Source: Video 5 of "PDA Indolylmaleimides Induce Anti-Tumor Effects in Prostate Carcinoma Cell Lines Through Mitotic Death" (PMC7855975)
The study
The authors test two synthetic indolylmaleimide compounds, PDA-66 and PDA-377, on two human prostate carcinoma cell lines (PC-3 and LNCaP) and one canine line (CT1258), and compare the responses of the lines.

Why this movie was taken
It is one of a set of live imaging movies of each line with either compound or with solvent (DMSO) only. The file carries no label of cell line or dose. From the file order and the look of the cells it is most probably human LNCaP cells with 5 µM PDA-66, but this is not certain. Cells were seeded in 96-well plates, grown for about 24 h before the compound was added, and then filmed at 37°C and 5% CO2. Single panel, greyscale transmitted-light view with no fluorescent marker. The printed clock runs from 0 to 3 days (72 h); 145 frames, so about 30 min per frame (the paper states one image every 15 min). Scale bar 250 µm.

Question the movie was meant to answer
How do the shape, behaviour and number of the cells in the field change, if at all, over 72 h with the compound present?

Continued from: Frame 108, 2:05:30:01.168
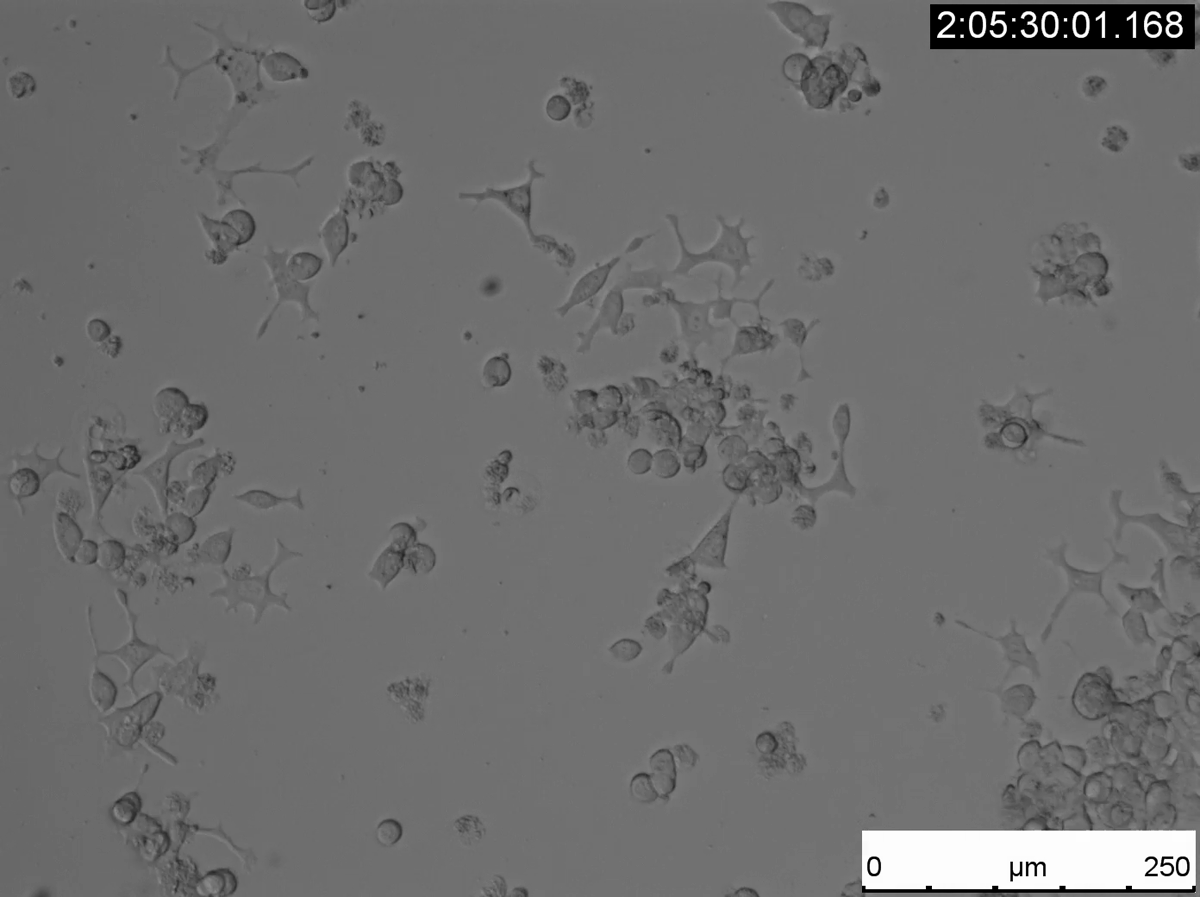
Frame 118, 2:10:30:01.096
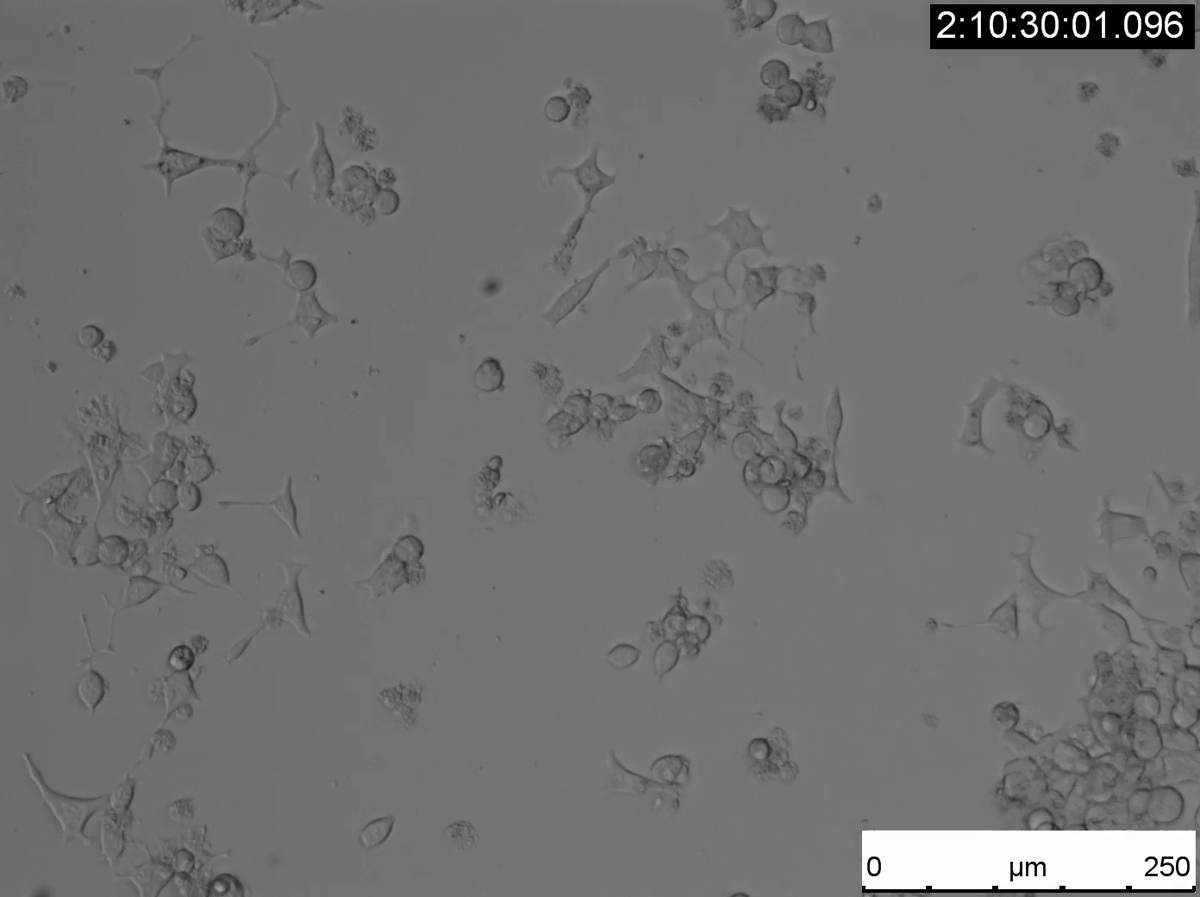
Renewed spreading dominates among the attached cells, and contractility is redrawing their adhesions. Rounded cells in the core of the central colony flatten into angular sheets from about 57:00. Near the bottom, the isolated sphere, long rounded, tapers to a lens after 57:00, and the pair below the lower-middle group puts out a flat, branched cell. A cell around the right-hand sphere crawls outward and by 58:30 is a crescent. Round cells thus keep a reserve of adhesion and actin-driven protrusion late in the recording.

At upper left, cells draw out thin, arching strands by 57:30. Their bodies probably contract and move while old attachment points hold, leaving tethers or retraction fibres.

The triangular cell below the satellite narrows to a spindle by 56:00, then releases its lower anchor and shortens up its tether, joining the satellite as an oval cell by 57:00. It leaves a granular ball at its old foot, where debris already lay, so this is the recoil of a living cell and not its death.

Damage continues at the large aggregate. A spread cell at its edge becomes a dark, granular ball by 58:00, and its upper edge gains granular material after looking smooth at 56:00. No division is clear.

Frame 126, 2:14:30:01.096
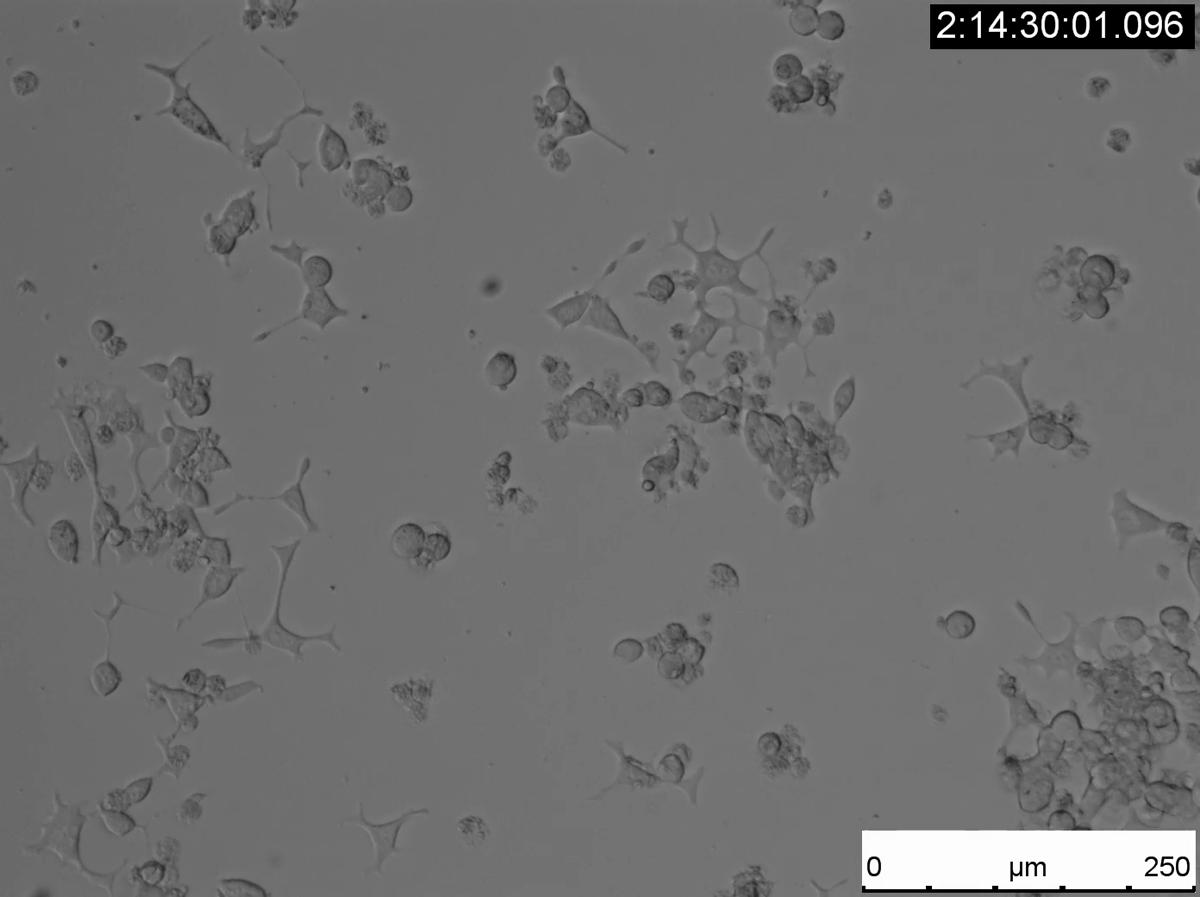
Migration along existing attachments, with rounding elsewhere, now redistributes the attached cells. At upper left, the granular cell loses its link to its partner around 61:00 and moves its body up the arching strand by 62:00, supporting my view that old anchor points hold while actomyosin hauls the body along. The star-shaped cell at the top narrows, climbs toward the debris-bearing sphere by 60:00 and withdraws its rear tail. In the central colony, a triangular cell breaks away and crawls beside the spindle cell by 62:30; this pair arises by migration, not division.

Adhesion fails elsewhere. A tailed triangular cell near the large aggregate is a sphere by 60:00, a central-colony edge cell also rounds, and lower-margin sheets contract into lumps. Neither sphere divides. Below that margin, a rounded cell becomes irregular with small dark bodies, possibly apoptotic fragments. Yet the lens-shaped cell near the bottom becomes star-shaped, confirming that long rounding is reversible.

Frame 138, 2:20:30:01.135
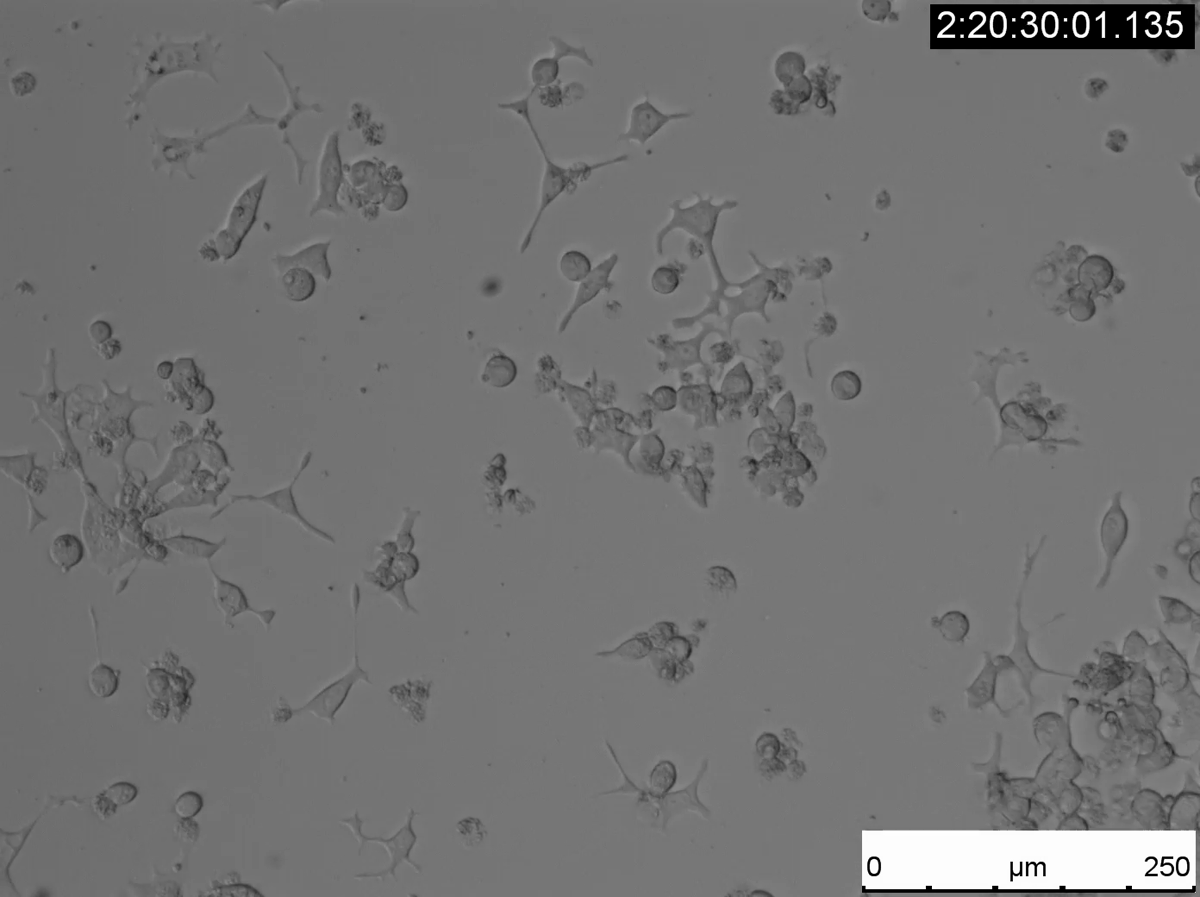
Traction and migration keep rearranging the attached cells, while others let go. Along the large aggregate, a star-shaped edge cell draws out a lengthening process until it is a thin, branched strand by 68:30. Gaps open beside it as a neighbouring patch condenses into dark, granular material by 67:30, probably damaged cells compacted by contraction. The tethered triangular cell above the aggregate breaks free by 64:30 and becomes a stable, tapered spindle. At the top, an angular cell crawls in from outside the field, a reminder that counts here reflect movement as well as division and death.

At upper left, the granular cell is pulled in two again. From 64:30 it is one broad, spiky body around a single clear area about 30 µm across, perhaps an enlarged nucleus. By 67:30 it is two bodies on a thin strand, and by 68:30 the strand has parted, with no rounding at any point. The clear area goes with the upper body. Traction tearing off a smaller, possibly anucleate part therefore fits better than mitosis, though an overlapping neighbour is not excluded.

In the last hour, the lens-shaped cell beside the central satellite becomes a smooth sphere, as apparently does one of the pair left of the central colony. Mitotic entry or simple retraction would fit; daughters are needed to decide.

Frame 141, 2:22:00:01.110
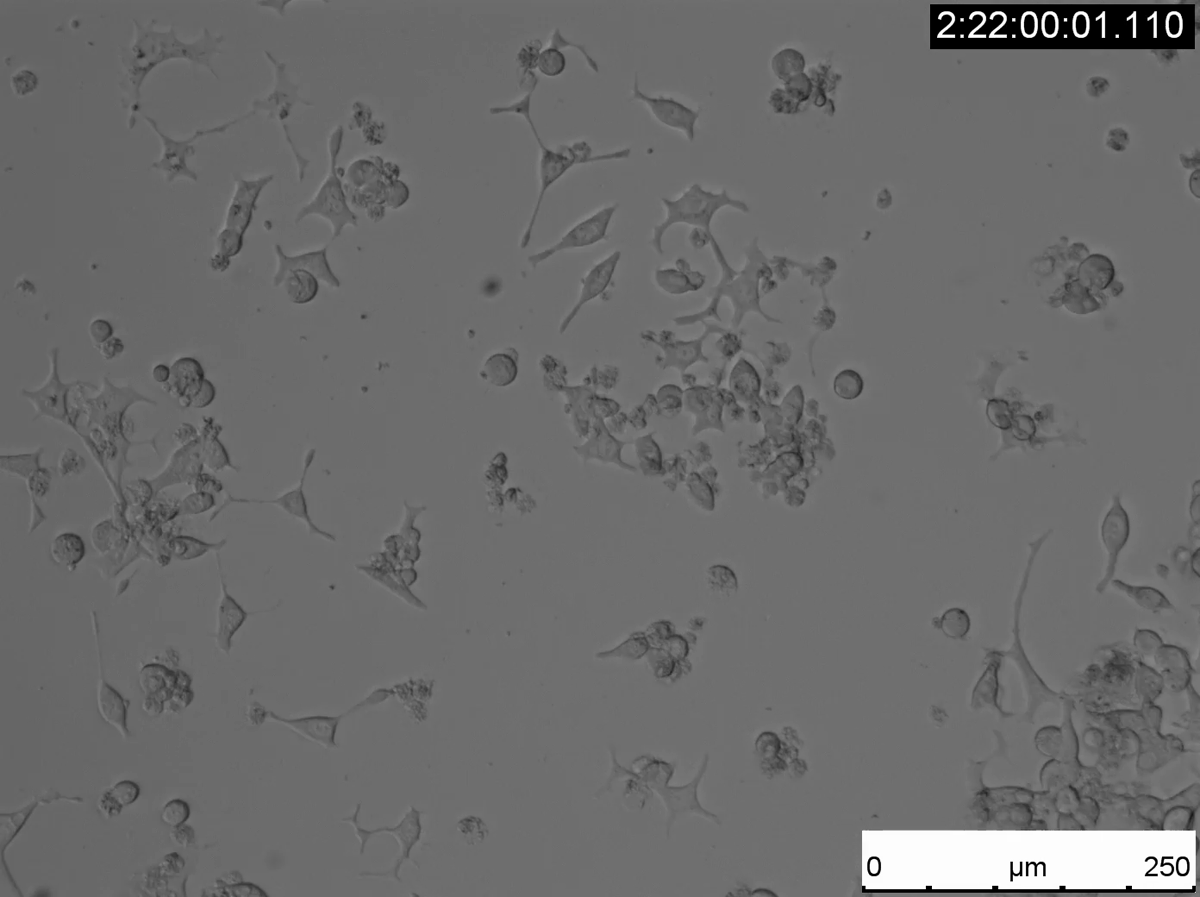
Spreading wins back most ground here, and the mitotic question left open an hour ago is partly answered. In the pair left of the central colony, the new sphere flattens by 69:00 and is a spindle by 70:00 without producing a daughter, so its rounding was reversible retraction, not division. The sphere on the colony's upper side likewise becomes a lens, and the lower-left sphere on a long thread broadens into a tapered cell.

Actin protrusion and rear release repolarise other cells. The triangular lower-left cell loses its long process around 69:30, leaving a strand briefly behind, and meanwhile extends a new process sideways to a granular remnant by 70:00. An edge cell leaves the large aggregate and reaches the tapered spindle above. The star-shaped edge cell briefly broadens, then tightens into an arched strand, as expected under tension.

Damage continues: the central satellite grows more granular, though blebbing could contribute. No division is clear.

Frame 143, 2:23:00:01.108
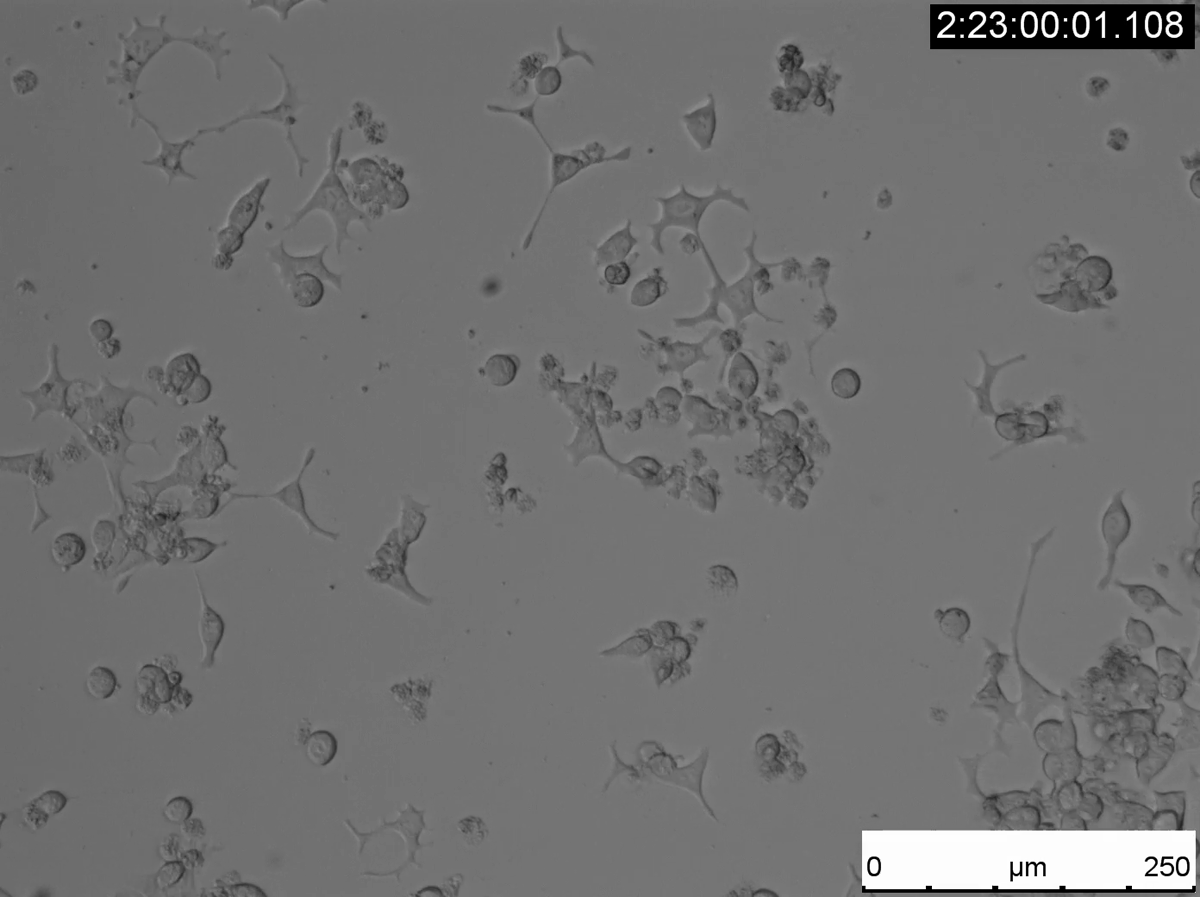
Retraction overtakes the recent respreading, so the ground I said spreading had won back was held only briefly. The lower-left triangular cell, which bridged to a granular remnant, lets go and is a sphere by 70:30, leaving the remnant behind. Its neighbour on the long thread contracts in two steps, to an oval and then a sphere. Anchors probably fail under actomyosin tension; weakened microtubules could add RhoA-driven contraction, but this remains unproven.

The spindle pair left of the central colony also contracts: one becomes a lens, then angular, while the other seems to shrink into a dark, lobed body by 70:30 and a small dark-rimmed one by 71:00. Counting the adjacent oval cell, three cells precede and three follow, so this is not division; blebbing or early apoptosis fits. At the top, a smooth sphere turns dark and lobed, also possibly apoptotic.

Protrusion survives locally: a branched cell spreads from the right-hand cluster by 71:00.

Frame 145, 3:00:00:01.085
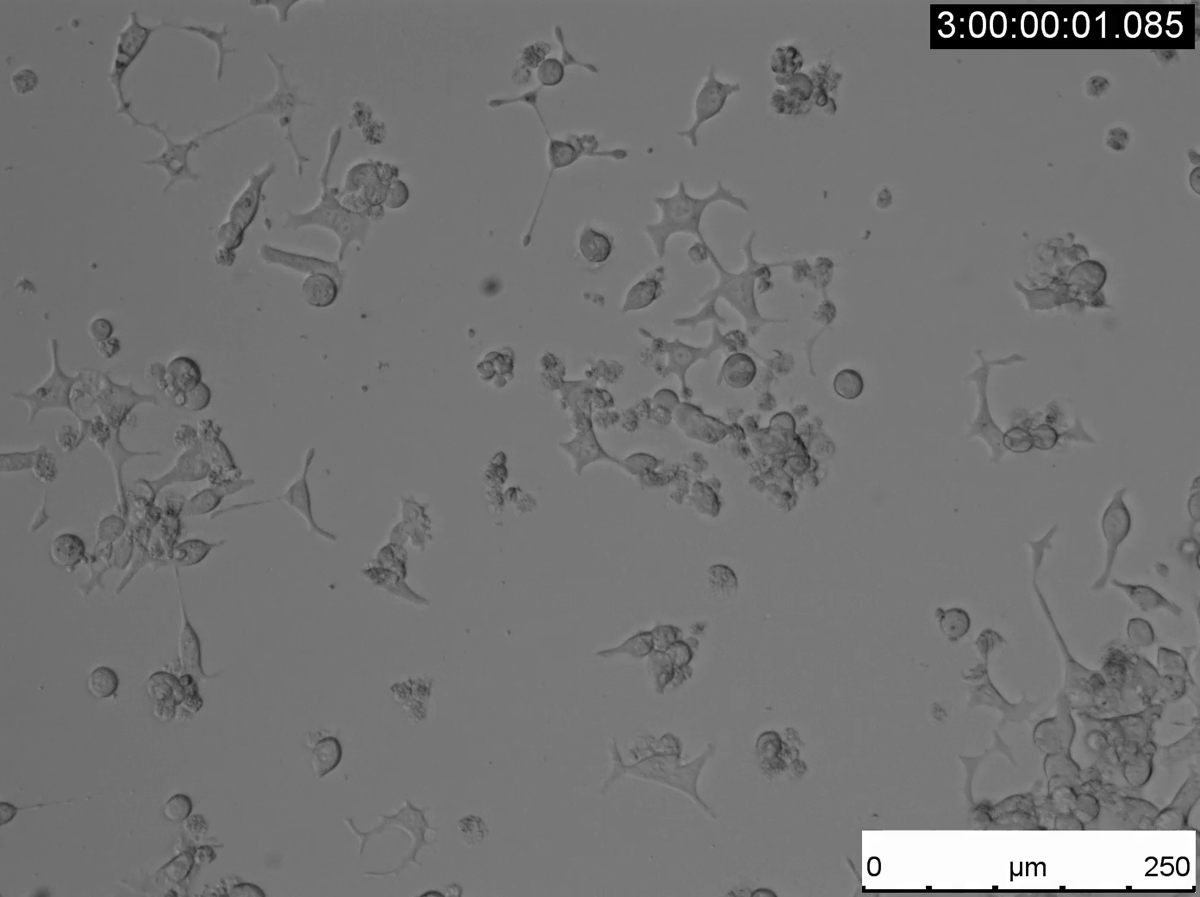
The population ends 72 h still trading spread and rounded forms, with no visible net growth. At upper left, the broad spiky cell contracts within the last half hour to a narrow, dense body still tied to its arching strand, so its anchors hold as cortical tension pulls in its margins. The large aggregate's elongated cell narrows to a taut thread with a small spiky end. Protrusion persists: the triangular cell above the central colony becomes a two-tailed spindle.

Left of the colony, the angular cell rounds up. The small dark-rimmed body is no longer distinct and fragments lie nearby, supporting death without excluding merging or overlap. The isolated sphere below it turns sharply lobed at 72:00, too late to judge recovery. It has been round since about 42:00 without dividing and has grown from about 19 to 24 µm across, far longer than an ordinary mitosis. Mitotic arrest ending in death would fit, but so would a detached cell that keeps growing. The sphere right of the colony also stays round, for 3.5 h without daughters, and a lens-shaped cell in the colony rounds likewise.

Across 72 h, much debris, fewer smooth spheres than at the start and no clear division suggest poor proliferation, perhaps from kinase or microtubule disturbance. Lasting mitotic arrest is not established, and without a labelled DMSO control neither is the compound's role.

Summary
These are probably LNCaP cells, which balance weak substrate grip, cadherin contacts and actomyosin tension. At 0 h most are smooth spheres in small groups. By 7:30 many attach and flatten, yet spreading and contraction alternate to the end. Round cells can respread after many hours, as the isolated lower-left sphere does near 44 h, and sharply lobed cells can smooth, as at 26:30.

Death is sporadic at first and accumulates. Single cells darken and pale between 6:30 and 9:00 and between 15:00 and 17:00, as in apoptosis. Others fail after apparent recovery by 34:30. At least three swell instead and collapse, by 38:00, 42:00 and 52:30, suggesting membrane rupture. From about 40 h, survivors increasingly form spindles, stars and long thin processes, while colonies gain granular remnants. By 72 h the central colony is partly broken up into debris and star-shaped cells, and smooth spheres are fewer than at the start. No cell was clearly seen to round and split into two daughters.

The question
Partly answered. Shape changes clearly: the mainly spherical population becomes mixed by 20:30 and 35:30, then splits into thin, branched survivors and granular remnants at 58:30 and 72 h. Behaviour is labile attachment, migration and reversible blebbing, with mounting death. Intact cell number shows no visible net growth and probably falls, but overlap, the field edge and debris prevent a reliable count. The covered area rises only from about 17% to 27%, debris and flattening included. In another, unlabelled movie of the same set, similar-looking cells round for about half an hour to two hours, split into two daughters that respread, and go from covering about 23% of the field to nearly all of it. Daughters persist there, so 30 min sampling should not hide many divisions here. The contrast supports poor proliferation, but cell line and dose are unlabelled in both movies, so no change can be firmly assigned to the compound. PDA-66 is known to inhibit microtubule polymerisation and arrest mitosis in neural progenitors, with only a minor effect on GSK-3β (PMC3922486).

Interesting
1. Some spheres enlarge without dividing. The isolated one left of the colony stays round from about 42:00 to 71:30, grows from about 19 to 24 µm, roughly doubling its volume, then turns lobed. Prolonged mitotic arrest fits; so does a detached cell that grows or swells. Mitotic slippage into large multinucleate cells is known in prostate carcinoma lines given another antimitotic compound (PMC6888667). Confidence is moderate for the growth and low for the cause. Test with a histone reporter, DNA content and phospho-histone H3.

2. Traction seems to pull one granular cell apart twice, at 41:00–41:30 and 67:00–68:30, without rounding. The separations are clear; whether both parts carry nuclei is not, and a hidden neighbour is possible. Survivors' long, knobbed processes may be related tethers, although LNCaP cells can also become neuroendocrine-like when starved of serum (PMC5023108). Test with nuclear, tubulin and actin labels and neuron-specific enolase.

3. Blebbing often reverses, yet some recovered cells later die. I am confident of the reversals, less so of the mechanism: RhoA/ROCK contraction could precede caspase commitment. Test with a caspase-3/7 reporter and a membrane-impermeant dye, with and without ROCK inhibition, beside DMSO.

